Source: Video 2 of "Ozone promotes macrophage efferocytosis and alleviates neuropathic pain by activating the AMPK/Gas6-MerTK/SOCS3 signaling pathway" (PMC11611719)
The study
The authors use a mouse nerve-injury pain model and cultured mouse bone marrow-derived macrophages (BMDMs) to test whether medical ozone affects the uptake of apoptotic cells by macrophages (efferocytosis), and whether AMPK and the receptor MerTK are involved.

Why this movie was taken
It is one of eight live-cell recordings comparing treatments. The label in the frame reads LPS, so this is taken to be the LPS-only condition: BMDMs from wild-type mice given LPS (1 μg/ml, 6 h) as an inflammation model. The caption is shared by all eight movies, so the match rests on the label and file number. Apoptotic neutrophils (mouse bone marrow, UV-irradiated for 15 min) were labelled with the dye BCECF (green) and added to the macrophages, which are unlabelled and seen in grey. Single panel; a white arrow is drawn on the frames, its target not explained. Frame interval, duration and scale are not given.

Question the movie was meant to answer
How do LPS-treated macrophages behave towards an apoptotic neutrophil over time, and is it taken up or not?

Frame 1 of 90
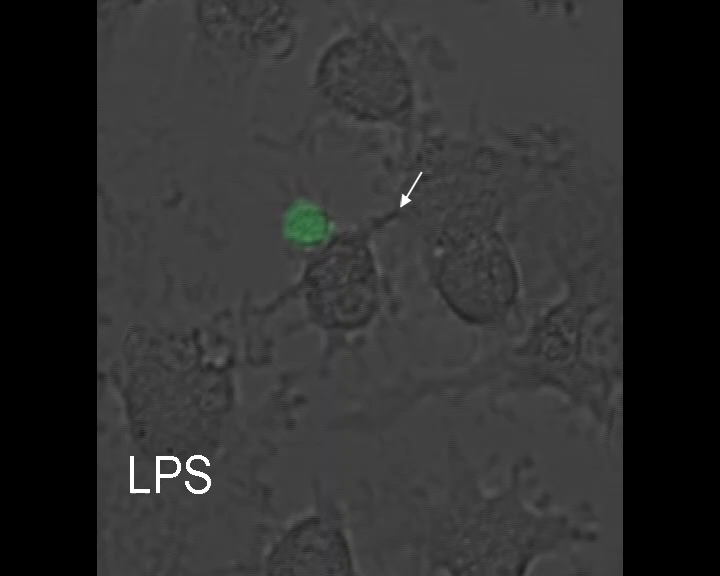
Macrophages clear dying cells by efferocytosis: they sense phosphatidylserine exposed on the apoptotic surface, partly through bridging proteins such as Gas6 that link it to MerTK, then build an actin-driven cup around the corpse and digest it in an acidifying phagosome. What LPS does to this depends on the system: it lowers MerTK and reduces uptake in human macrophages (PMC6001567), but in mouse BMDMs given LPS for 24 h, Mer falls while uptake by Gas6-independent routes rises (PMC4669813). The recording therefore asks whether an inflamed macrophage that meets a corpse actually engulfs it. BCECF is held inside cells with intact membranes and dims at low pH, so the neutrophil's signal reports its position, its membrane integrity and, if it is swallowed, possibly its acidification.

At the start, one apoptotic neutrophil sits against the upper edge of a central macrophage, apparently touching it but not enclosed. Its signal is compact, so it has kept its dye and its membrane is probably largely intact; a small labelled bump at the contact side may be an apoptotic bleb. No cup is visible around it. The macrophage has a granular, vacuole-rich body and thin processes, one of which runs from beside the contact toward a neighbouring macrophage and ends at the arrow. That process may be exploratory or a retraction fibre. The surrounding macrophages are spread and adherent, and none contains labelled material. The macrophage and neutrophil are therefore at the contact stage, before any uptake; whether they are tethered cannot be told from one frame.

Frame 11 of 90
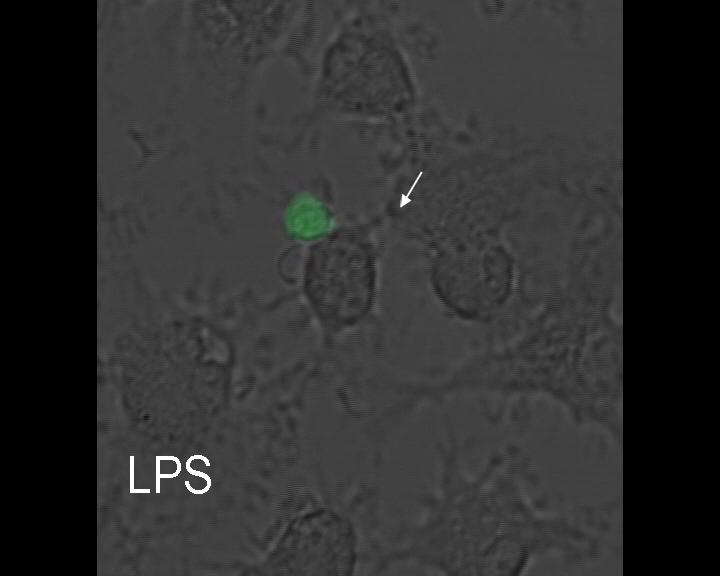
The LPS-treated macrophage is active at its surface right beside the neutrophil but does not engulf it. Its body narrows slightly, and from early in the interval it raises a thin, clear fold from the flank just below the corpse. For a few frames this fold reaches up along the corpse's outer, lower side, so its edge skirts the target; it then draws back and rounds into a clear loop below the corpse by the end. The fold lacks the granules of the cell body, so it is probably an actin-driven ruffle that curls, or a bleb; LPS is known to induce ruffles and macropinocytic cups in macrophages (PMC12702681). Because it covers one side only and withdraws within a few frames, it is at most an abortive attempt at wrapping, and nothing shows that the corpse triggered it.

The neutrophil nearly keeps its place and size, and its BCECF signal rises slightly, so there is no sign of dye leakage or acidification. The labelled bump at the contact side also persists, which favours a stable bleb or attachment point. Holding contact while the macrophage changes shape makes tethering more likely, though the neutrophil could simply be stuck to the substrate. The process at the arrow persists and now looks more beaded, without turning toward the corpse.

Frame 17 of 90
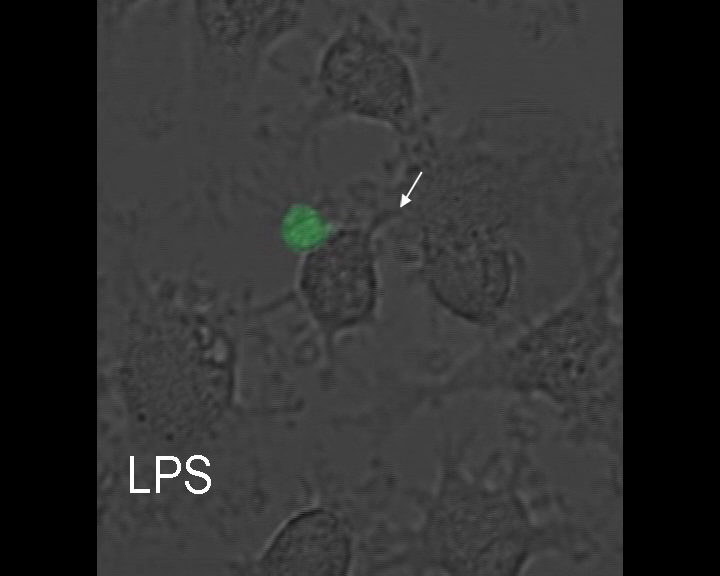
The LPS-treated macrophage keeps remodelling its surface while holding the neutrophil at its edge, and engulfment has still not started. The clear protrusion on its flank is gone within a few frames, its outline fading largely in place. That fits a thin ruffle flattening somewhat better than a shrinking bleb, though loss of focus or detachment is possible. It left no labelled material inside the macrophage, so it captured no visible part of the corpse.

The neutrophil then shifts a little and settles against the upper flank of the macrophage, with its labelled bump still pointing to the contact site. Moving without losing this link makes tethering more likely and weakens the idea of a corpse fixed to the substrate. Its BCECF signal stays compact and bright, and no cup rises around it. The process at the arrow becomes smoother and curved, so it is being remodelled rather than left as an inert fibre, but it still extends away from the corpse.

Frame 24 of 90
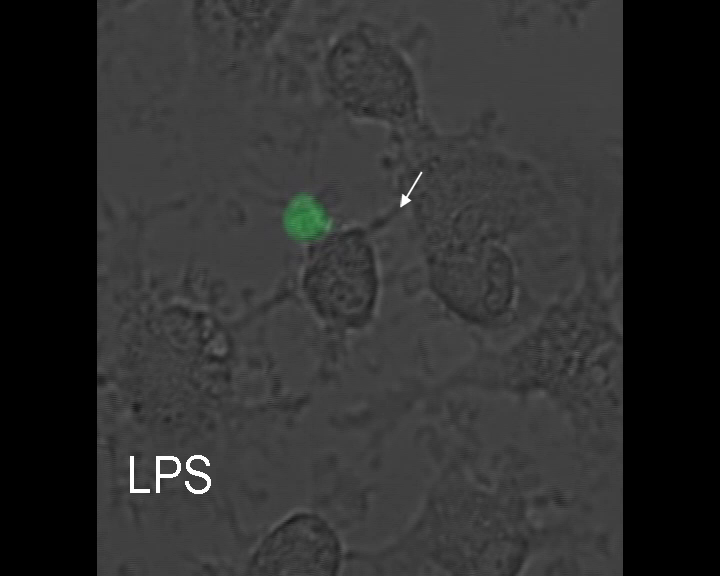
The LPS-treated macrophage is still failing to engulf the neutrophil, and their contact is becoming narrower. The neutrophil edges outward, and by the end the macrophage's shoulder beneath it has drawn in, so the broad apposition seen earlier is reduced to the labelled bump and perhaps a thin strand below the corpse. This is the opposite of a cup spreading over its target. Persistence of the bump at the junction fits a small adhesive tether that does not trigger wider actin-driven wrapping; weak MerTK signalling could explain that, but the movie cannot show it.

The macrophage's force-bearing shape is changing too. The process at the arrow straightens and thickens near its base, the one toward the opposite neighbour becomes more distinct, and the short tail below shortens. Tension along these two attachments probably reshapes the body and may pull it from the corpse. BCECF stays bright and confined to the neutrophil, with none inside the macrophage.

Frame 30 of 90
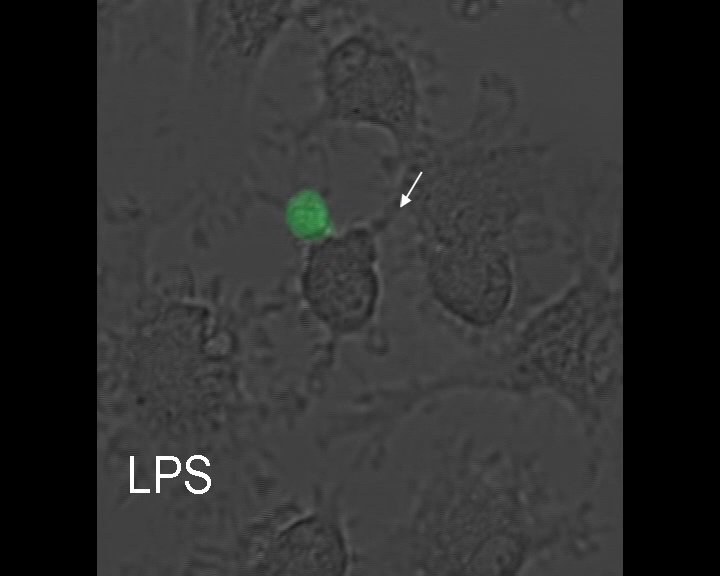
The LPS-treated macrophage keeps its hold on the neutrophil without starting to wrap it. Its shoulder fills out again beneath the corpse early in the interval, so the previous narrowing was not the start of detachment, and my suggestion that tension was pulling the cell away is weakened. The neutrophil barely moves, while its labelled bump stays drawn to a point at the macrophage's upper edge. That fits a tether under slight tension, although a bleb lying against the cell would look similar. No cup rises along the corpse's sides, and BCECF remains bright and outside the macrophage.

Meanwhile, the macrophage redistributes its attachments. The process toward the opposite neighbour breaks up into a fainter, beaded strand, the one at the arrow becomes less distinct beyond its thick base, and thin processes lengthen from the lower end. Protrusion therefore continues away from the corpse, so the cell is not generally immobile; what is missing is actin-driven spreading over the target.

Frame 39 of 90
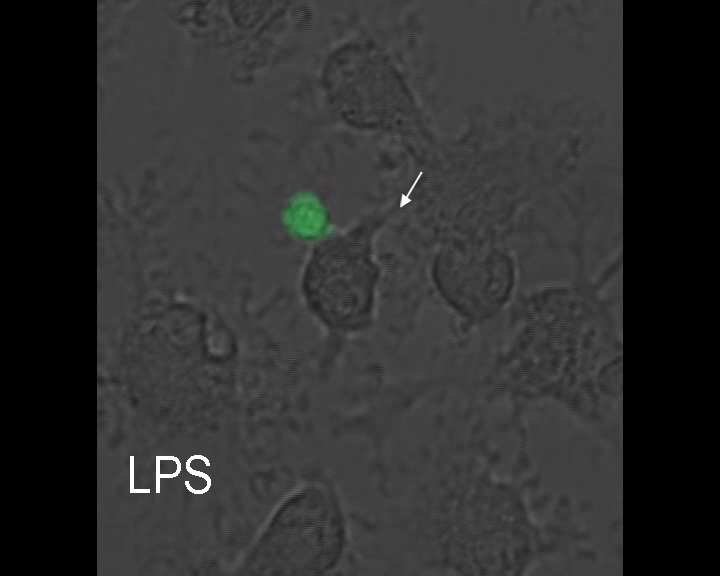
The LPS-treated macrophage is putting its protrusive effort into its own polarity, not into the corpse. The process at the arrow, which had become faint beyond its base, re-forms first as a beaded strand and then as a thick, continuous arm drawing out the cell's shoulder. At the opposite end, the small rounded protrusion disappears and the thin processes give way to one broader tail. The body is therefore becoming bipolar, probably through actin-driven extension and actomyosin tension between two anchored ends. The process at the arrow was being rebuilt, not lost.

The neutrophil stays beside the base of this arm, and its labelled bump still meets the macrophage's upper edge. Contact thus survives another reshaping, supporting a tether, but no membrane climbs around the corpse. Its BCECF signal has been climbing steadily and is now about one and a half times its starting level, while its outline has hardly changed in size; this is the reverse of the dimming expected in an acidifying phagosome, although focus or detector settings could also raise it. A rounded outline becomes clearer within the macrophage's lower body; it carries no BCECF and is probably the nucleus or a large vacuole, so it is not evidence of uptake.

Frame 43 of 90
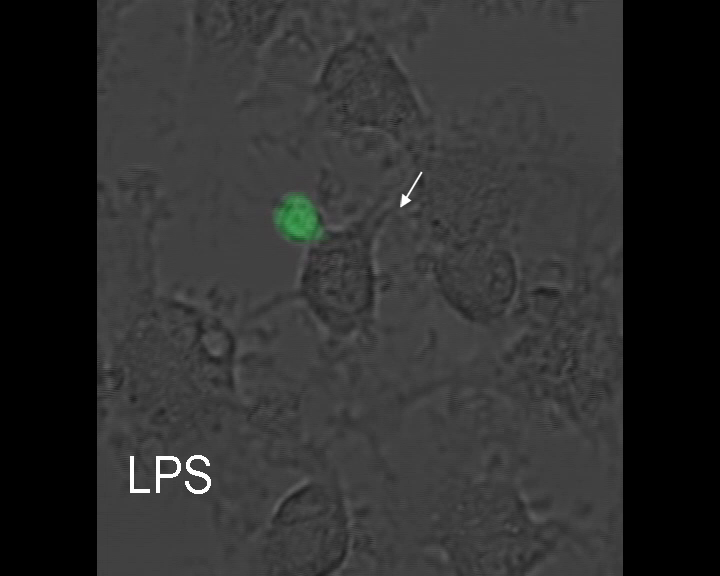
The LPS-treated macrophage is shifting its anchorage again. The broad tail breaks into small rounded protrusions and largely withdraws, so the bipolar shape I described was short-lived. Meanwhile the strand toward the opposite neighbour fills in as a continuous process joined to the flank, and the arm at the arrow stays thick and curves. Retraction at one site with reinforcement at others suggests local turnover of adhesions and actin, not a fixed migration axis.

The neutrophil drifts slightly outward, and its labelled bump moves with it while staying at the macrophage's upper edge, so the link is either flexible or renewed as they move. A faint, unlabelled fold appears beside the corpse, above the macrophage's concave upper margin. It could be a ruffle from this cell or from the neighbour above; it lies along one side only, so it is not yet a cup. BCECF remains bright and outside. The rounded outline in the lower body blurs, perhaps through movement or focus.

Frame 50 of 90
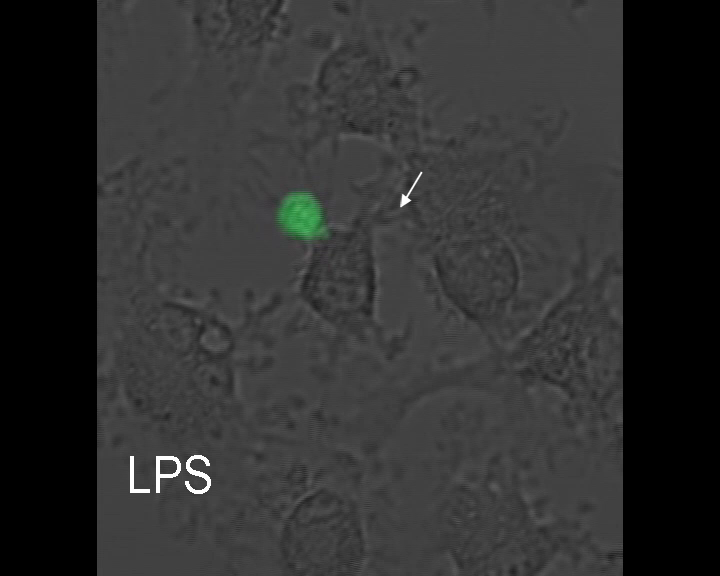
The LPS-treated macrophage lets its fold beside the neutrophil go and keeps shifting its anchorage, so engulfment still has not begun. The unlabelled fold disappears almost at once without closing over the corpse, which fits a passing ruffle, not an early cup.

The process toward the opposite neighbour thins and breaks up near the macrophage's flank, leaving a strand on the neighbour's side; some of that bridge may therefore have belonged to the neighbour. As this link weakens, the lower end pushes out a new tail with a small branched foot, probably an actin-driven extension finding fresh adhesion. The arm at the arrow narrows, then ends bent and less distinct.

The neutrophil hardly moves, and its labelled bump stays pointed at the macrophage's upper corner. Contact thus outlasts another round of remodelling, favouring stable binding without the spreading that internalization needs. BCECF remains bright and outside the macrophage, so there is no sign of membrane rupture or acidification.

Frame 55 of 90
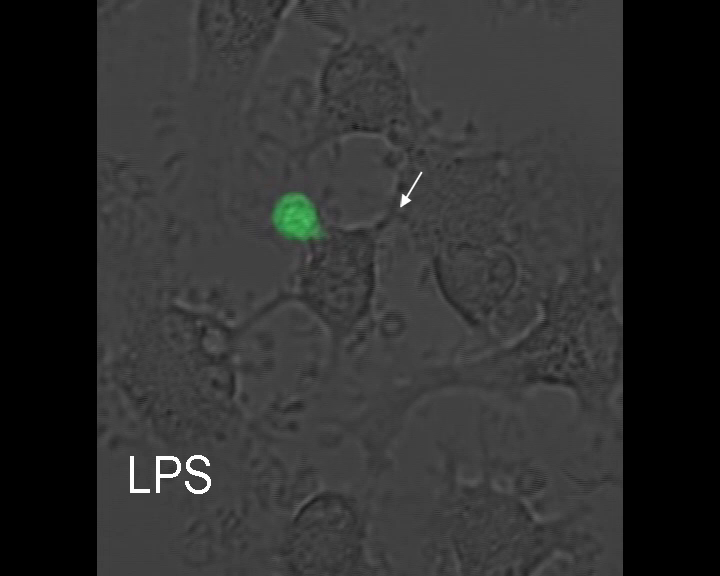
The LPS-treated macrophage rebuilds its links to neighbouring cells, again without wrapping the neutrophil. The arm at the arrow, bent and indistinct before, straightens within two frames and merges with the upper margin into a smooth concave arc around the clear space above. The broken bridge toward the opposite neighbour fills in over the same few frames and borders a similar rounded space. Such arcs usually mark cell edges under actomyosin tension between adhesions, so these spaces are probably gaps between anchored cells, not phagocytic cups. The new lower tail loses its branched foot, so that attachment did not last. A small unlabelled ring beside it late on may be a bleb or curled ruffle.

The neutrophil shifts slightly outward, and its labelled bump looks more tapered toward the macrophage's upper corner. This fits a flexible tether being stretched, although a bleb changing shape is possible. Its BCECF signal keeps rising, to almost twice the starting level without a clear change in the corpse's size, and none appears inside the macrophage, so binding still does not lead to internalization or visible acidification.

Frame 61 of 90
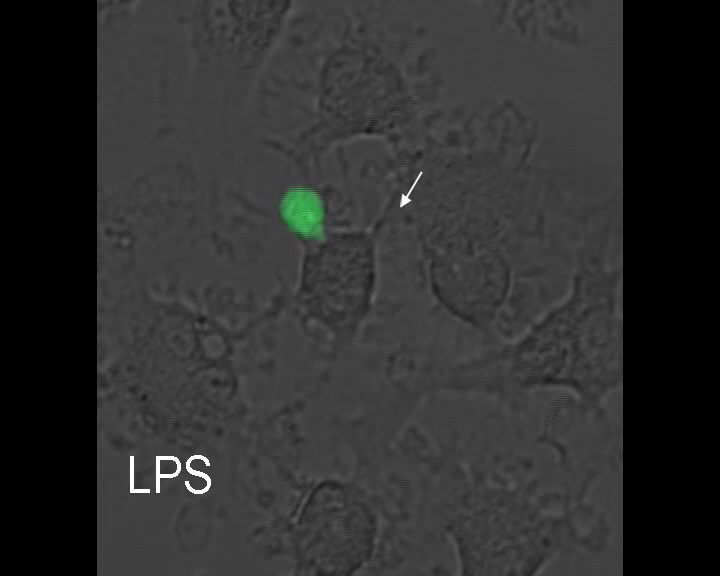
The LPS-treated macrophage still only holds the neutrophil, but the corpse now shows more clearly where it is held. Its body swings inward and upright, mostly in the last two frames, while the labelled bump stays almost fixed at the macrophage's upper corner. Pivoting about one point supports a local tether and argues against the corpse being broadly stuck down, although the macrophage itself hardly moves here, so a bump anchored to the substrate beside it would look the same. The bump merges into a teardrop outline, perhaps because the corpse has tilted or been drawn closer.

The macrophage becomes broader and squarer: its concave upper margin flattens, its tail shortens, and the bridge toward the opposite neighbour thins and becomes patchy. These changes probably reflect shifting tension as adhesions release. The unlabelled ring by the tail vanishes within two frames, as a transient bleb or ruffle would. Faint folds gather beside the corpse, but on one side only, so they are not a cup. BCECF remains bright, now about twice its starting level, and outside the macrophage.

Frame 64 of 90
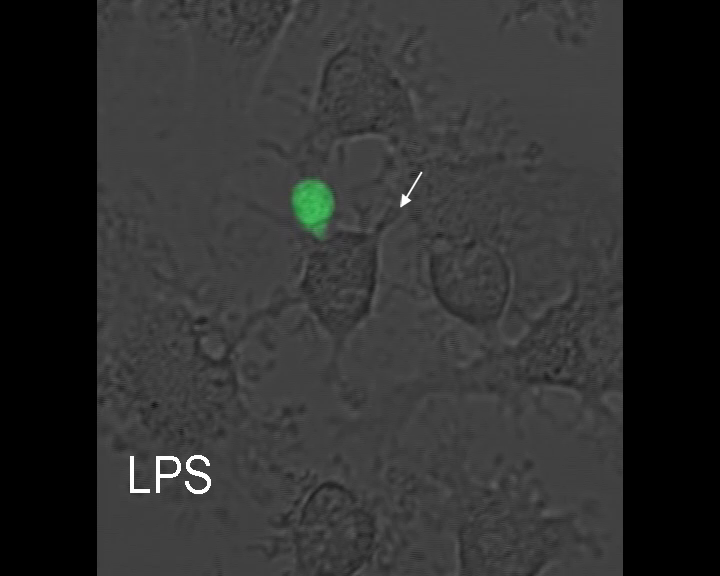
The neutrophil keeps pivoting on its attachment, and the LPS-treated macrophage still does not enclose it. The corpse's body swings further inward and upright above the macrophage's upper corner, while the labelled bump stays there and stands out again as a short cone. The teardrop outline was therefore probably a matter of tilt, not absorption of the bump into the corpse. The cone carries weaker BCECF signal than the body, as expected for a thinner part; acidification cannot be excluded on brightness alone, but no membrane visibly surrounds it.

The macrophage meanwhile re-anchors its lower end: its squared body tapers, and a thin tail extends from the tip, while the bridge toward the opposite neighbour sharpens into a curved edge. This suggests renewed adhesion under actomyosin tension. The folds beside the corpse fade, and a small forked fold appears on the upper margin nearer the arm at the arrow, so ruffling continues without organizing into a cup.

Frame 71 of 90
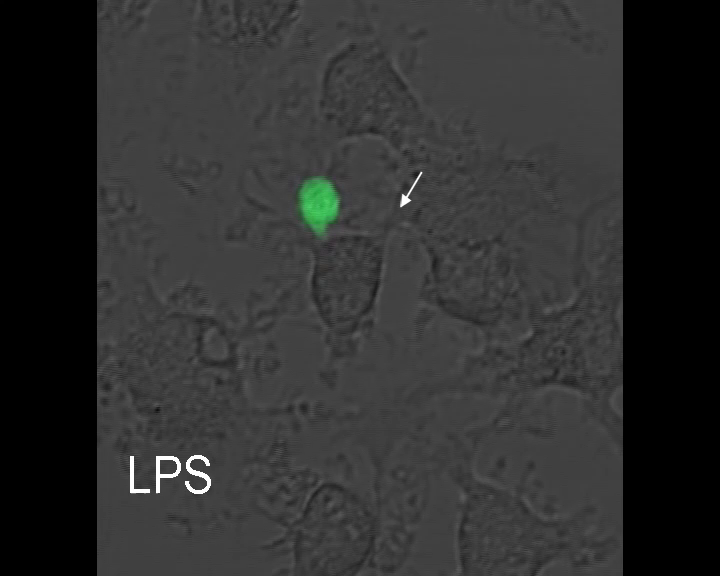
The LPS-treated macrophage withdraws most of its outlying attachments and becomes compact, yet the neutrophil stays at its upper corner, still not engulfed. The bridge toward the opposite neighbour fades first. The lower tail then curls, breaks up and shortens to small knobs, leaving a blunt, rounded end. This sequence suggests adhesions releasing and actomyosin pulling the cell body in. The renewed anchorage I described at the lower end was therefore brief. The arm at the arrow loses its thick base and ends as part of a thin arch leading to the adjacent macrophage, so some of that edge may belong to the neighbour.

The corpse sways slightly, then stands more upright with its labelled cone on the macrophage's corner. Contact that outlasts this retraction fits a small, firm tether, although a narrow gap could go unresolved. The forked fold vanishes almost at once. On the corpse's outer side, a thin unlabelled line early on runs without a break into the macrophage's corner and tapers away from it, as a slender process of this cell would; the corpse may therefore rest beside the base of that process. Its lower part then becomes faint, leaving a curved fold that does not enclose the corpse. BCECF stays bright and outside the macrophage: binding without visible internalization.

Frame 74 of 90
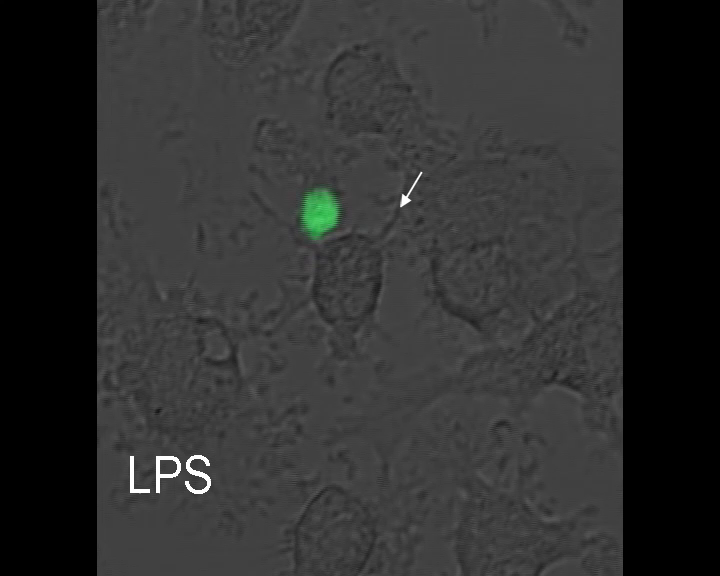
The neutrophil dips toward the LPS-treated macrophage, but this is probably a tilt of the bound corpse, not uptake. The corpse's body sinks steadily while its labelled tip stays at the upper corner, so the cone between them shortens to a blunt point. Its outline also shrinks by about a fifth over these few frames without losing brightness, as an elongated body turning more end-on would; shortening of a tether remains possible. The macrophage's upper margin rises into a low dome beside the contact, yet it does not climb the corpse's sides, and BCECF remains bright and outside.

The macrophage also begins to spread processes again. The arm at the arrow returns within one frame as a slanting process from its shoulder, so at least its base belongs to this cell, while the arch to the adjacent macrophage fades. A thin strand reappears toward the opposite neighbour, and the lower knobs gather into a short, broad tail. The fold on the corpse's outer side straightens into a line leading to the macrophage's corner; it slants away from the corpse, so it is more probably a process than a cup wall.

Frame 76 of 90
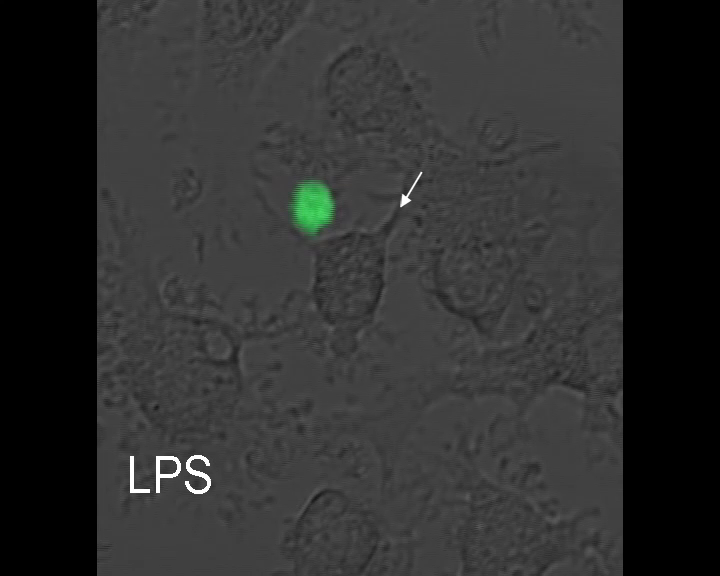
The LPS-treated macrophage again pulls on its arm instead of taking up the neutrophil. The corpse shifts back outward and slightly up with its blunt labelled tip still at the macrophage's upper corner, and its outline regains most of its former size, so the earlier approach was probably a tilt, not the start of drawing it in. BCECF remains bright and outside the macrophage.

The arm at the arrow thickens, and its base broadens into the shoulder. The low dome beside the contact flattens into a straighter margin running from corpse to arm, as expected if the arm has gained adhesion and actomyosin tension is pulling the cortex taut. At the lower end, the tail rounds into a smooth, granule-poor knob, probably a retracting tip or bleb, and the strand toward the opposite neighbour is lost near the macrophage. The line on the corpse's outer side is first continuous with the macrophage's corner and then fainter along its middle, while its lower end still lies at that corner beneath the corpse. It therefore fits a thin process of this macrophage going in and out of clear view better than a cup wall.

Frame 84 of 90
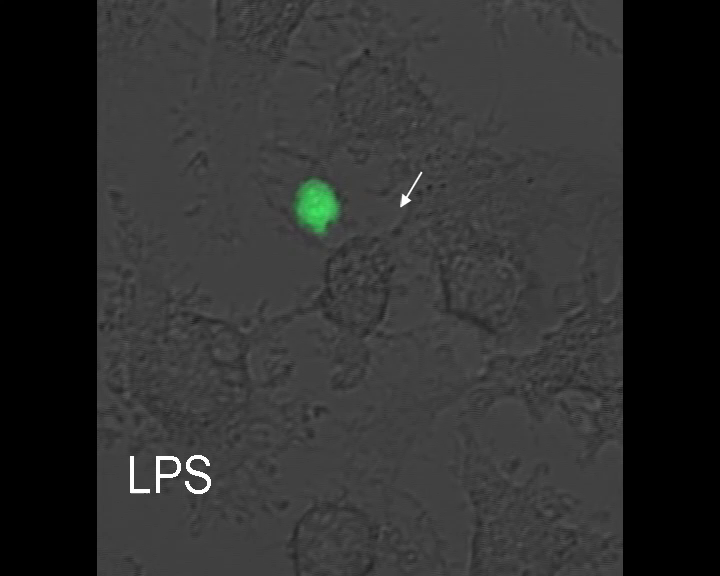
A gap widens between the LPS-treated macrophage and the neutrophil, so binding looks weaker at the very stage when uptake would require more contact. The macrophage's granular body rounds up, which lowers its upper margin, but its apparent shift is mostly a drift shared by the neighbouring cells. The corpse lags behind this drift and ends about a sixth of its own diameter farther from the body.

Contact may survive through a process instead. The unlabelled line on the corpse's outer side darkens early in the interval and joins the macrophage's shoulder as a tapering extension passing just below the labelled tip, so it probably belongs to this cell; it thins again later. It runs away from the corpse and does not cup it. The neutrophil's blunt tip sharpens into a narrow peg, which a tether under tension or a rotated bleb could produce. Its BCECF signal reaches about 2.6 times the starting level at about the middle of the interval, with little change in outline, then dips slightly; it stays outside the macrophage.

The arm at the arrow thins to a beaded remnant, while the strand toward the opposite neighbour re-forms and joins the flank. Tension has probably shifted to that side. The lower knob becomes an irregular, branched foot.

